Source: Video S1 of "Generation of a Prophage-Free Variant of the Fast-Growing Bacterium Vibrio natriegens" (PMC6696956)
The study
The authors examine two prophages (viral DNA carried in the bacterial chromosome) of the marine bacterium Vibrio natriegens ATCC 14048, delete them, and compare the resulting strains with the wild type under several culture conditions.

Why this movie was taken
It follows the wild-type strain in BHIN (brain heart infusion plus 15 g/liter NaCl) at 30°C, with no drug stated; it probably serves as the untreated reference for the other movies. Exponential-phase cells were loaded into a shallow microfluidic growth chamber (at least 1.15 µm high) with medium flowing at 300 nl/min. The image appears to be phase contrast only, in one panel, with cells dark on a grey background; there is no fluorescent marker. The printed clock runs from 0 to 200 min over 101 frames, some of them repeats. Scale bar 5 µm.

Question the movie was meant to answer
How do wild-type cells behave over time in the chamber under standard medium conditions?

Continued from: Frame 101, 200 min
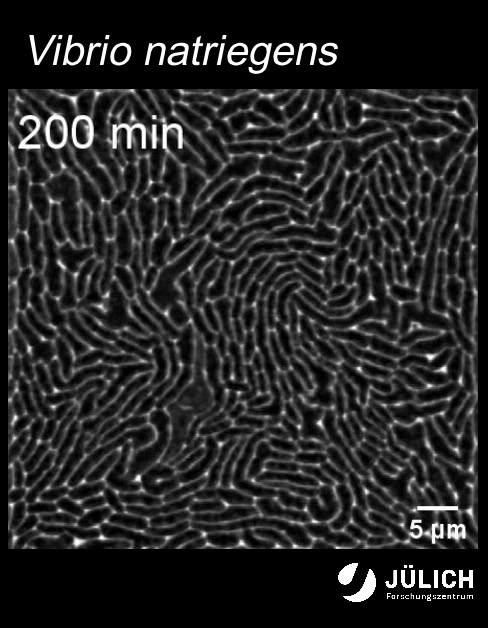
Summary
Wild-type *V. natriegens* grows by lengthening its wall and dividing across it, so each cell's growth pushes on its neighbours. Two founders divided nearly in step for three rounds (four cells by 26 min, eight by about 50 min, sixteen by about 74 min). Synchrony then faded, and the lineage reached about 45 cells at 106 min, 105 at 130 min, 275 at 156 min and 380 in view by 166 min. Doubling took about 22–24 min at first and 19–20 min after 106 min, so crowding did not slow growth.

Under the low roof the descendants spread as a near-single layer of locally aligned rods. Pressure folded end-to-end chains against the rim and turned rods into gaps. From about 100 min some cells became swollen, then lobed or branched. Many later divided at narrow necks, releasing rod-like daughters while one sister kept most of the deformity.

The field filled by 168 min and cells were pushed out of view. By 184 min free space had nearly gone and rods were bending; between 196 and 200 min the layer flowed downward in steps and some straightened. No lysis was recognisable.

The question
The movie answers this partly. Under standard flow, wild-type cells grow and divide steadily without visible lysis: the frames from 0 to 156 min show the expansion, and those to about 162 min show intact, phase-dark cells throughout. Growth is not uniformly normal, because misshapen cells (130, 148 and 162 min) and one filament (162 min) arise without a drug.

After 168 min cells leave the view, so growth rate cannot be followed, and the packing at 200 min could hide an isolated burst. One broad cell paled gradually after 170 min while keeping its outline, which is ambiguous. One microcolony without a prophage reporter cannot exclude rare or non-lytic induction, nor say whether prophages affect growth or shape. That needs replicates and the deletion strains.

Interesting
First, misshapen cells cluster and pass deformity mainly to one daughter. This could reflect inherited abnormal wall, or squeezing by the roof: founders look 1.3–1.5 µm wide, against a stated minimum height of 1.15 µm. *E. coli* pressed from above grows flat with bulges, yet keeps its average division time and still places Z-rings across any longer axis (PMC4471898), much as these cells grow at full pace and split at necks. I am confident of the pattern, not the cause. Lineage tracking in chambers of different heights, with a fluorescent wall label and FtsZ reporter, would separate these; the prophage-free strain would test a phage contribution.

Second, one corner rod reached about 15 µm while neighbours divided. It lengthened at about the colony's own rate, then showed pinches roughly 4 µm apart at 164 min as it left the view, so its division looks delayed rather than lost. It could have DNA damage, spontaneous SOS induction or a septation fault. The elongation is clear, the explanation speculative; SOS and prophage reporters with a DNA stain would test it.

Third, rods looked narrower and wavy late, and some straightened when the layer moved. Elastic bending is likely; true narrowing is uncertain, since tilt or focus could mimic it. Membrane-stained 3D imaging, then releasing pressure, would test both.

